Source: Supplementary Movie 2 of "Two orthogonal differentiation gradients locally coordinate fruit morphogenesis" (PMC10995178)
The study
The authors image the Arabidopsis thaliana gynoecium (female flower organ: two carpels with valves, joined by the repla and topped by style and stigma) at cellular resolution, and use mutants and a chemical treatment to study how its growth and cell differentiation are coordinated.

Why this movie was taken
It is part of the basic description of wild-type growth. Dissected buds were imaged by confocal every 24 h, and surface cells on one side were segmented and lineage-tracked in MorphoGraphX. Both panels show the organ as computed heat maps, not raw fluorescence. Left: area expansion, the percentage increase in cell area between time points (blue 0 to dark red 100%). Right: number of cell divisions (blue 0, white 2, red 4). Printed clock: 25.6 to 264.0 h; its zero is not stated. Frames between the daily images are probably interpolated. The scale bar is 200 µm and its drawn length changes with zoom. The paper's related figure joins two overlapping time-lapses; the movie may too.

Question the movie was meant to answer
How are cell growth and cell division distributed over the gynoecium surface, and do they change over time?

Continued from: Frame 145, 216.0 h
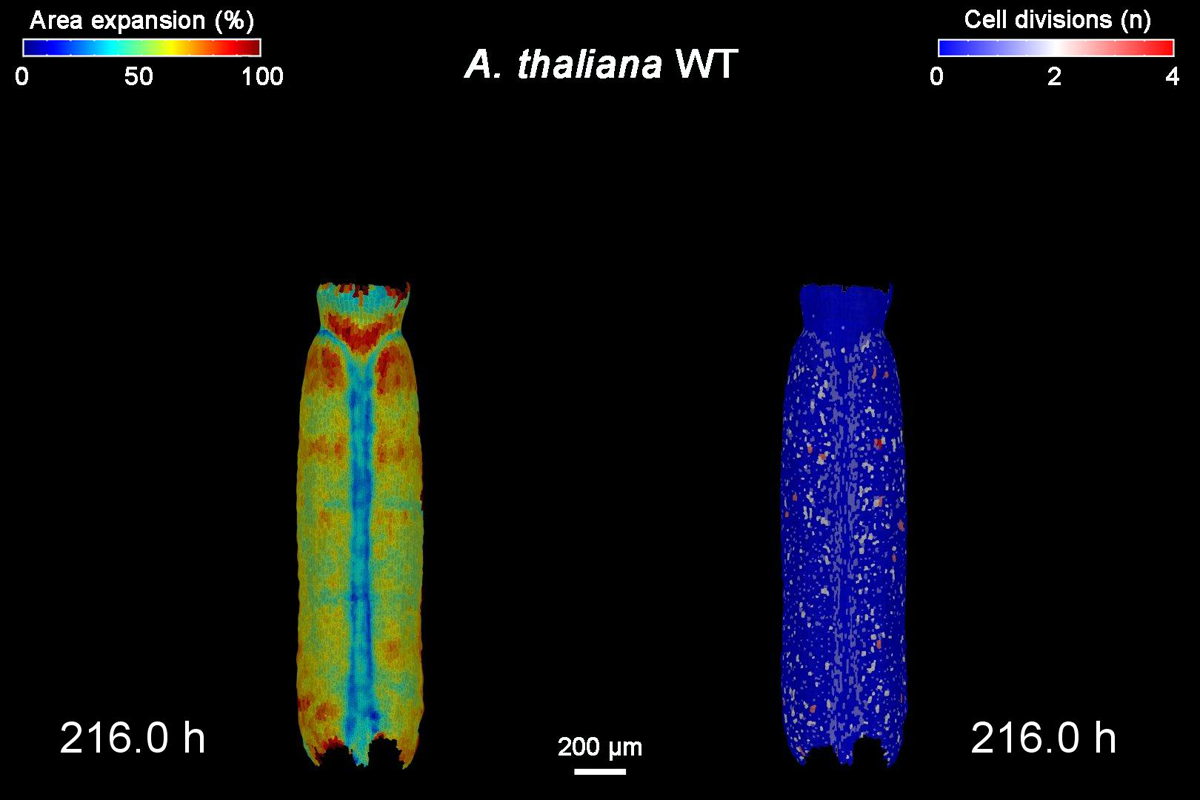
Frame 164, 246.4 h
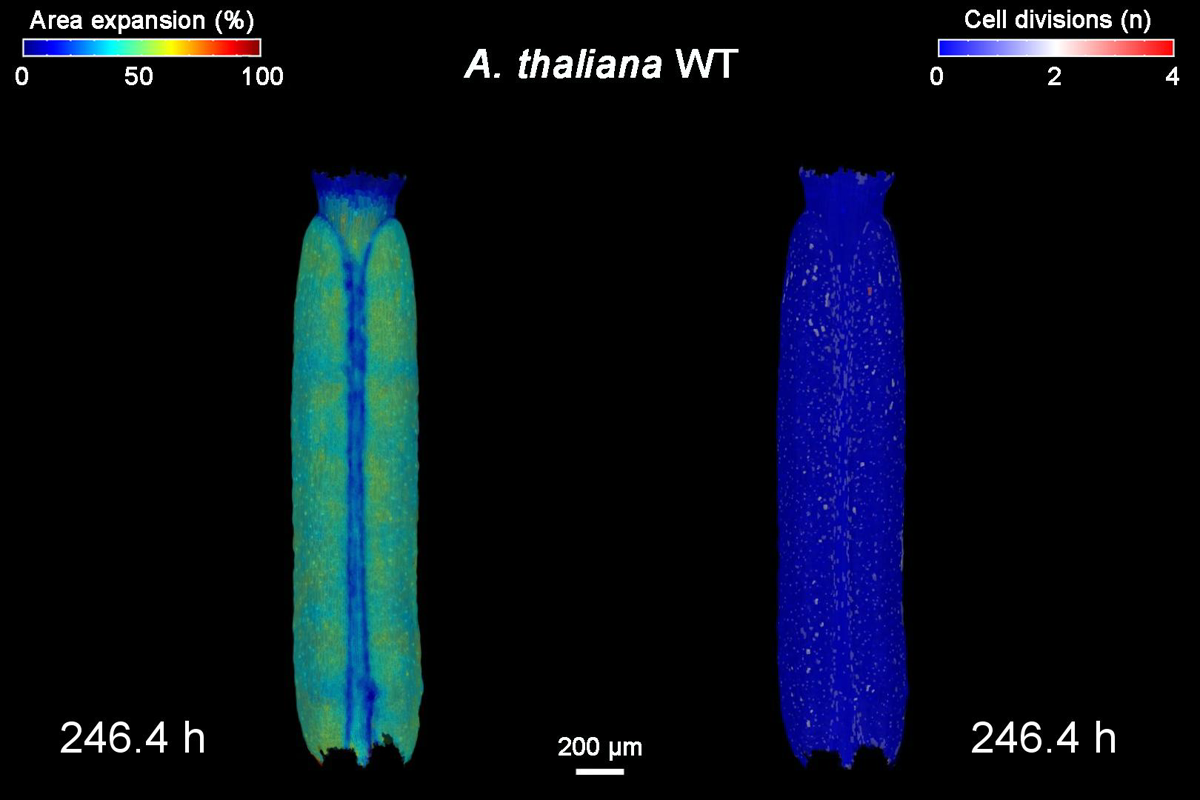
The gynoecium shifts from proliferation to slower growth, sustained mostly by expansion of cells that no longer divide. It lengthens from about 1,880 to 2,490 µm, roughly 25% per 24 h against 36% earlier, and widens only slightly, from about 490 to 530 µm. Valve expansion falls to about 40–50%, becoming more even along the length. The companion growth-direction maps show sideways growth falling to about 10% while lengthwise growth stays above 30%, so widening is being shut down first.

Within the slow stripe, two lines at about 20% begin to flank a slightly faster core near 28%, as expected of valve margins beside a replum. The dividing files still run mainly along these lines but are sparser. In the valves, divisions shrink to tiny, isolated spots of about one division, with a few larger patches nearer the apex. They are commonest near the stripe and rarest at the outer flank. The spots would fit late stomatal divisions, but these remain unmarked.

The style drops from near the cap to about 45–55%, and the presumed stigmatic rim to about 5–15%, suggesting the apex is maturing first. In flowering plants the ovary wall resumes growth after pollination (PMC5444452), so this slowing may be an approach to a pause near flower opening.

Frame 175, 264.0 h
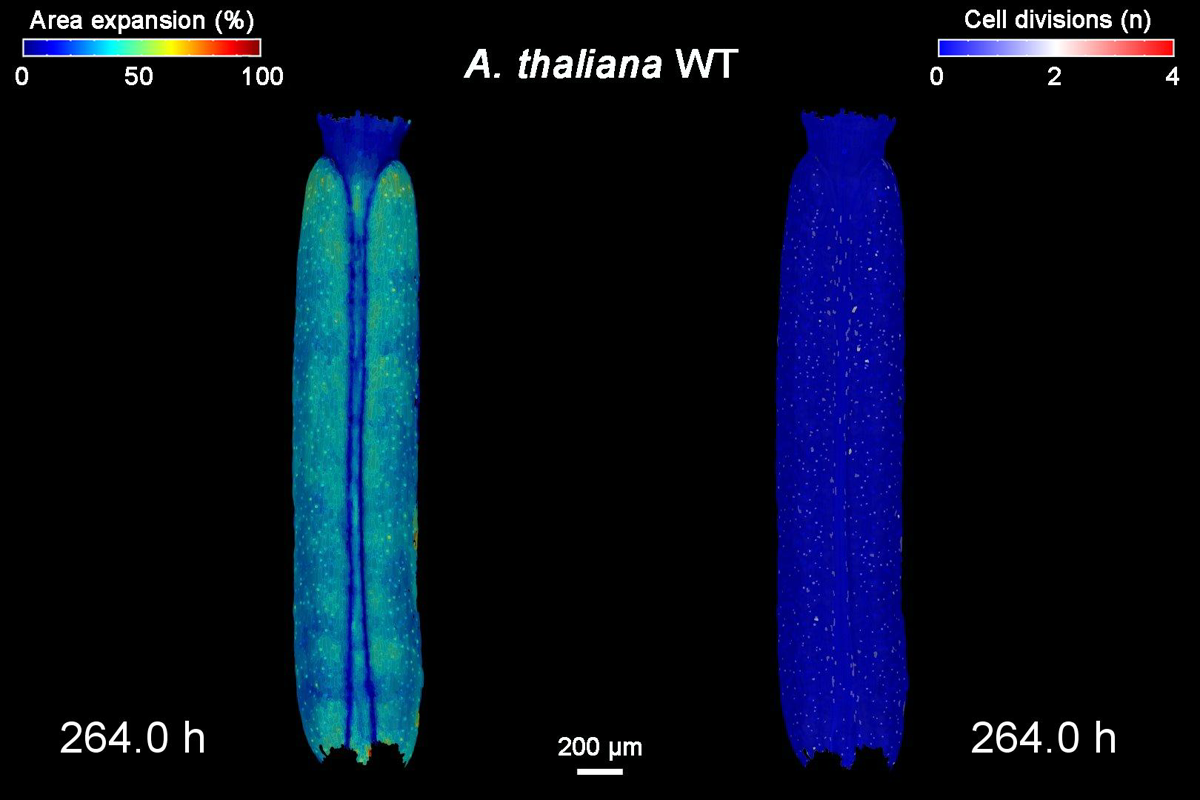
The gynoecium ends the movie elongating almost entirely by enlarging cells that have stopped dividing; only about 2% of its surface still divides. It reaches roughly 2,780 µm, but elongation has slowed further, to about 17% per 24 h, with little gain in width. Valve expansion eases to about 27–38%, highest at the shoulders and beside the replum and lowest at the outer flank. With the earlier fading of division from the outer flank inward, this suggests that maturation crosses each valve toward its margins. The style nearly stops, falling to about 10–15% except where its V meets the replum, which supports the apex maturing first.

Two lines at roughly 5–15% now cleanly flank a replum core near 30%. Because these presumed valve margins must lengthen with the organ, their cells are probably narrowing or sinking into a crease.

The few divisions left in the stripe lie mostly along these margin lines, leaving the replum core almost undivided, while tiny division spots persist across the valves. Scattered small spots also expand faster than surrounding cells, mostly at about 40–50%. About a quarter of them coincide with a division in the same interval, roughly twice the chance rate. This fits young guard cells swelling around their final division, though they are unmarked. Growth has thus outlasted general proliferation, tissue by tissue.

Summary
The gynoecium is a tube of cells joined by shared walls, so local wall yielding shapes it while division partitions the enlarging tissue. From 25.6 to 264.0 h it grew from about 85 to 2,780 µm long but only from about 85 to 550 µm wide, so its growth was strongly axial. Until about 50 h nearly all flank cells at least doubled per interval and divided about once or more, while the rim lagged. By 64 h a slower central stripe, probably a replum, appeared between faster flanks. Mapped flank expansion dipped around 64–72 and 120 h and rose after each dip, but elongation only slowed from about two-fold per 24 h early on to about 30–38%, held there to 216 h, then fell to about 17%. The rebound near 96 h came from widening. By 185.6 h a fast, nearly division-free neck, the probable style, lay below a slower rim, and slow lines arched over the valve shoulders. By 216 h about four fifths of the surface had stopped dividing, while scattered small cells and files along the stripe's edges continued. By 264 h the style had nearly stopped, presumed valve margins barely expanded, and valves still expanded about 27–38%.

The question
Growth and division were widespread at first, then became regional and partly separated. Expansion split along the mediolateral axis (64–124.8 h: slow stripe, faster flanks) and the apical axis (216 h: fast style V; 264 h: nearly stopped apex). Division ceased early at the apex and declined patchily elsewhere. By 216–240 h it was also fading across each valve, rarest at the outer flank and commonest near the stripe, and by 264 h expansion was graded the same way. Expansion outlasted general proliferation, and division was almost gone by 264 h.

The movie answers the question clearly for the tracked surface. It does so only partly for early rates, capped at 100%; for exact timing, because each map appears to report the preceding 24 h and frames between are blends; and for tissue identity and variation between organs.

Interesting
1. The central stripe slowed by 64 h, long before two sharp slow lines bounded it at 246.4–264 h. The companion growth-direction maps of the same organ show it lengthening like its neighbours from about 72 h but hardly widening, so medial identity may restrict widening early, with valve margins refining later. I am confident of the pattern, less so of identity. Test: replum and margin reporters (RPL, IND, SHP), and growth direction in their mutants.

2. Rim cells expanded with almost no division from about 94 h, nearly the whole apex had stopped dividing by about 190 h, and the style fell from near the cap at 216 h to about 10–15% over most of its surface at 264 h. Each valve seems to quiet from its outer flank toward the replum. Cell-cycle exit may therefore spread along two axes, perhaps with endoreduplication and later wall stiffening. The patterns are measured; the mechanism is a guess. Test: cell-cycle reporters, nuclear DNA content and wall-stiffness measurements.

3. Isolated valve cells divided among non-dividing neighbours, and at 264 h scattered spots expanded faster, only about a quarter of them matching a division in that interval. They are probably stomatal lineages, which appear on valves before flower opening in other work (PMC10593234); I am moderately confident. Test: track MUTE and FAMA reporters, and ask whether the spots vanish in *spch* mutants.

